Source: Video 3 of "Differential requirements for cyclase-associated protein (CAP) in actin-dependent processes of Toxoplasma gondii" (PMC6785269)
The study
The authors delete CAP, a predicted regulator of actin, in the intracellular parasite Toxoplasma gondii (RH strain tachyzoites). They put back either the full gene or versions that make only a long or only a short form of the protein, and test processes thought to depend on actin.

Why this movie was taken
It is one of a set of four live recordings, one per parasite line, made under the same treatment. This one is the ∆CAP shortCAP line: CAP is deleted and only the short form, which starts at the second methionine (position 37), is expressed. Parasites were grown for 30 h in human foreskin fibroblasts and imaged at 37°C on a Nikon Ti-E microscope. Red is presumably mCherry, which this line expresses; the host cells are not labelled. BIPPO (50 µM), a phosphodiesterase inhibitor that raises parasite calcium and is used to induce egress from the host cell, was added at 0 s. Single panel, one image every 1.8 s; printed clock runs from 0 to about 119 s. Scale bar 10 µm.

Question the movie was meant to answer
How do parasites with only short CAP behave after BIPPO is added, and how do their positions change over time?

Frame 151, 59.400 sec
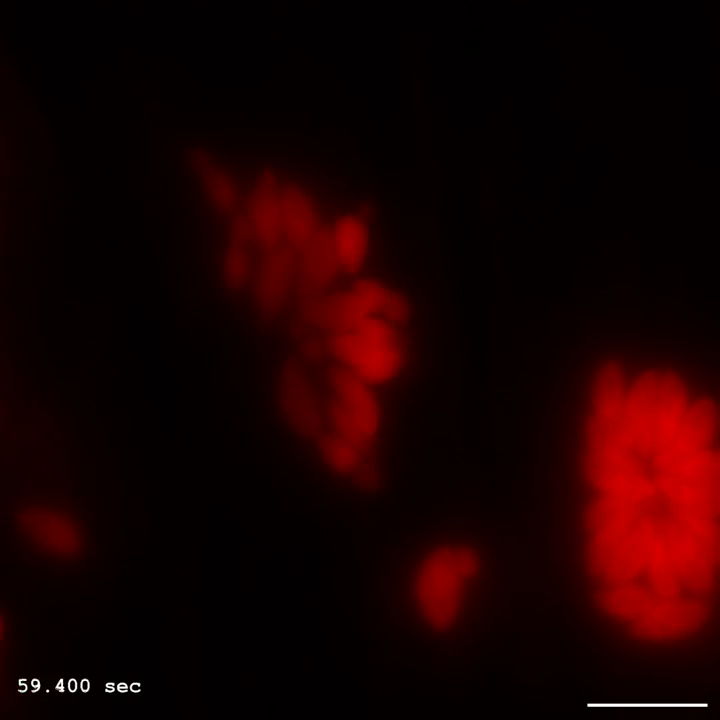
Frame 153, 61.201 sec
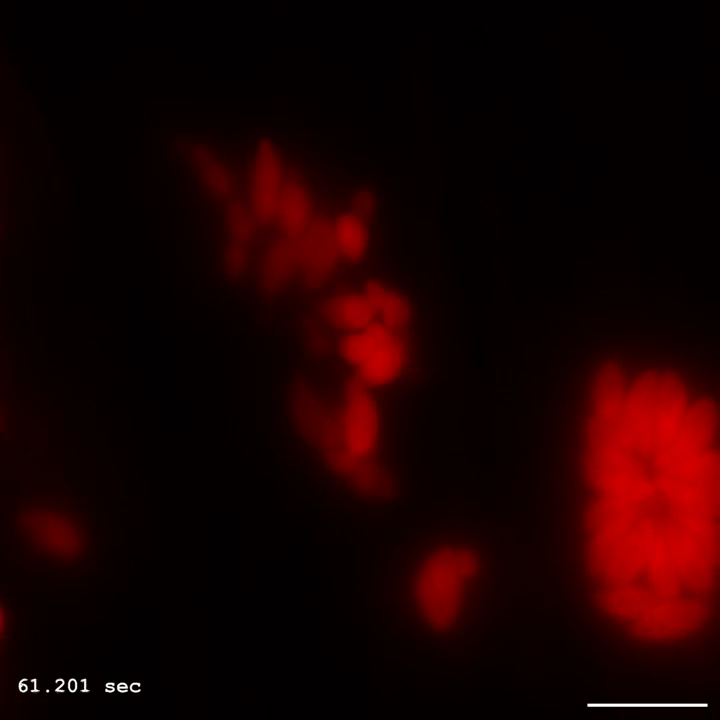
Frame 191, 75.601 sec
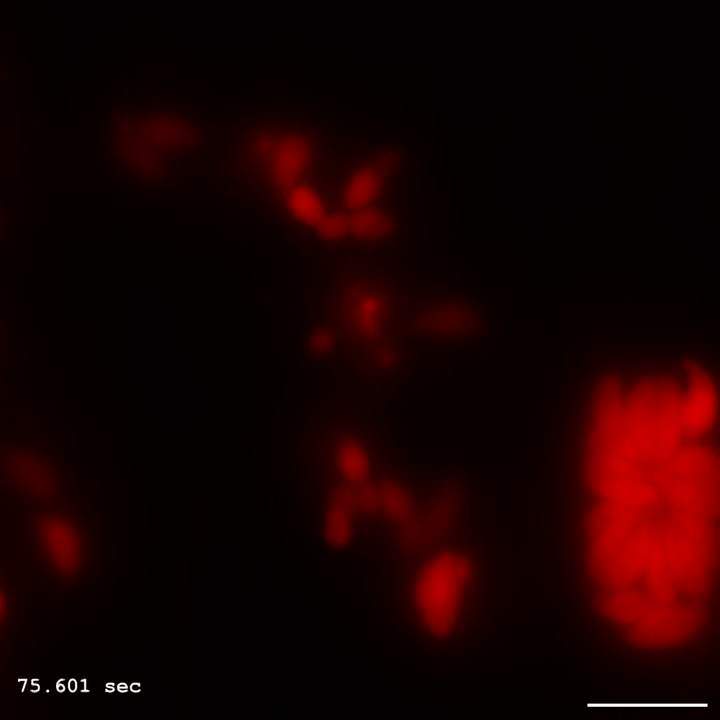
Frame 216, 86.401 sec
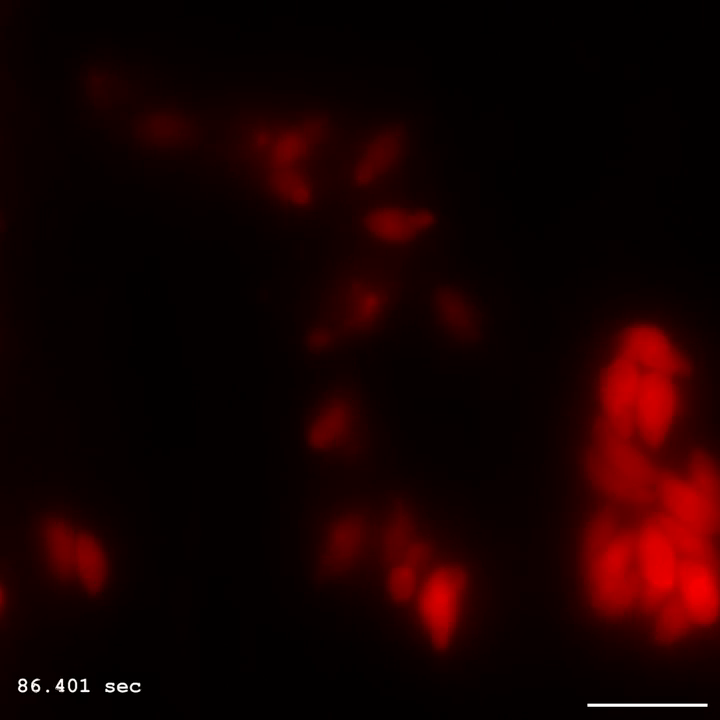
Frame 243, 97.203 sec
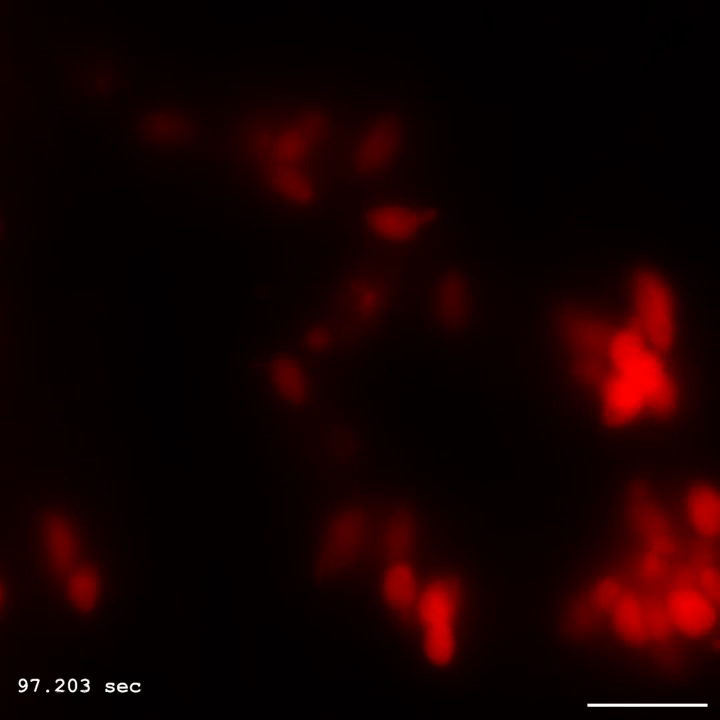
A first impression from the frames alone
A single pioneer parasite activates over 10 s before its siblings, which break formation as it gets through. Seen: the corner parasite pushes out and hooks from about 70 s while the rosette holds. It bends across its siblings' apical ends by 81 s and shows a waist at 84.6 s, as the siblings loosen and split into clumps by 86.4 s. Inference: the pioneer may breach the vacuole or host membrane, and the breach (ion change or loss of confinement) may release the rest. Alternatively, all share one signal and the corner parasite simply had a lower threshold. The close timing makes a causal link worth testing.

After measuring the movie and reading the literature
One parasite leaves its vacuole ahead of siblings
In one drug-triggered Toxoplasma cluster, a corner parasite moved about 5 s before its siblings, but the siblings were shifting and rearranging before the cluster broke up, and nothing in the movie shows that the first parasite set them free.

What decides cause was not imaged: no calcium, no leak marker, no secretion, no intervention. The movie can give only order of movement, and in detail for one vacuole.

In that vacuole (1 of 1 measured) the early mover is real. Up to 66.6 s its corner changed no more than the rest; at 68.4 s it and the patch touching it changed while other regions stayed near baseline. A narrow tip appeared at 70.2 s, the body hooked by 73.8-75.6 s, and the tip bent over siblings by 81 s. Held frames, saturation and bleaching do not explain this.

The siblings did not wait for it to get through. At 73.8 s the whole visible cluster shifted, and its lower part moved about 0.7 um by 79.2 s while largely keeping its pattern. The stage did not drift, but a separate pair nearby moved similarly, so host-cell movement is plausible. Rearrangement was plain at 81-82.8 s and break-up came at 84.6-86.4 s. The narrowing at 81.0-84.6 s falls inside this rearrangement. It fits passage through an opening, but no membrane is labelled, and bending or depth could look the same.

Edge-first movement was seen by eye in 5 of 6 scored vacuoles, in the shortCAP, full CAP and longCAP lines; ∆CAP shifted internally first. Only 2 of 6 had a clear single leader. Thus being first at the edge is not special to shortCAP. Some observations go against independent timing: in Video 1 upper one parasite stands outside before the rosette opens, in Video 4 neighbours follow the leading tip, and here all regions jump in one interval. An automated lead-time comparison failed on noise; its raw values gave the bright vacuole a longer spread than the CAP vacuoles.

The best account is a shared drug signal with spread activation times, most visible at the outward-facing edge (inference, 60-65%). An early leak that speeds the rest remains possible (about 20%). The nearest paper, PMC9113570, already holds that PLP1 permeabilises membranes before rupture and that calcium influx amplifies motility; permeabilisation also occurs in immobilised parasites, so physical passage is not required.

The source paper uses these movies for dispersal after egress and plots egress per vacuole (Fig 4D); the passages read give no order within a vacuole. I found no paper on a pioneer-release step, but searched only titles and abstracts. What remains new is a timed example of staggered egress.

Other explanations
1. Pioneer-triggered release by early leak (about 20%). For: published feed-forward model in which PLP1 permeabilises membranes before rupture and calcium entry amplifies secretion and motility (PMC9113570); the joint jump at 73.8 s; the order in Video 1 upper and Video 4 lower. Against: the 73.8 s jump is mainly displacement; any sibling may have secreted; two separate early points in Video 1. The stronger form, release at about 84.6 s when the pioneer gets through, is contradicted in the one vacuole measured. Untested: leak and calcium.
2. Mechanical disturbance: recoil, tension loss or host-cell movement displaces the cluster (about 10-15% as main account; a likely contributor at 73.8 s). For: a separate pair nearby also drifts down 2-7 px from 73.8 to 81 s. Against: non-rigid rearrangement follows. Untested: host cells are unlabelled.
3. Artefact (under 5%): held frames identified, no common field shift, little saturation. Widefield depth means an out-of-plane earlier mover cannot be excluded.

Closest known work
Nearest: PMC9113570 (opened, passages): PLP1 permeabilises the vacuole and perhaps host membrane before rupture, and calcium influx feeds forward to secretion and motility. Same: the amplification mechanism proposed here. Differs: the passages read do not describe one leading parasite. What is left as new is small: a timed example of one leader, 5.4 s ahead of any sibling displacement, in one shortCAP vacuole.
PMC4223073 (opened, passages): ionophore-induced permeabilisation of immobilised wild type depends on PLP1. Same: a leak needs no physical exit. Differs: population assays.
PMC6294395 (opened, passages): PLP1 loop mutants fail to permeabilise and are retained in spheres. Differs: no leader in the passages read.
PMC5375643 (opened, passages): the inter-parasite F-actin network collapses 10-60 s after ionophore, before motility and egress. Same: a vacuole-wide change before departure. Differs: no leader in the passages read.
Seen in search only, not opened: PMC6372287, PMC4850295, PMC5349149.

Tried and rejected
An automated onset-area measure failed as a comparison: several vacuoles crossed low thresholds at 1.8 s (longCAP both, shortCAP upper), so noise dominated and edge-first scoring in the other vacuoles rests on eye alone. Its values, 10% to 50% of area: shortCAP bright 72.0 to 84.6 s; CAP upper 18.0 to 21.6 s; CAP lower 21.6 to 25.2 s; ∆CAP 30.6 to 52.2 s; shortCAP upper 50.4 to 52.2 s. Taken at face value the bright vacuole's 12.6 s spread is longer than in the CAP vacuoles (3.6 s each), so a long single lead is not shown to be typical; the numbers are not reliable enough to claim it is special.
Stage drift at 73.8 s was rejected. The first shift search saturated at 6 px and was repeated wider. Unique-image picking missed low-motion images in the other movies, so their times are read from frames, good to about 2 s.

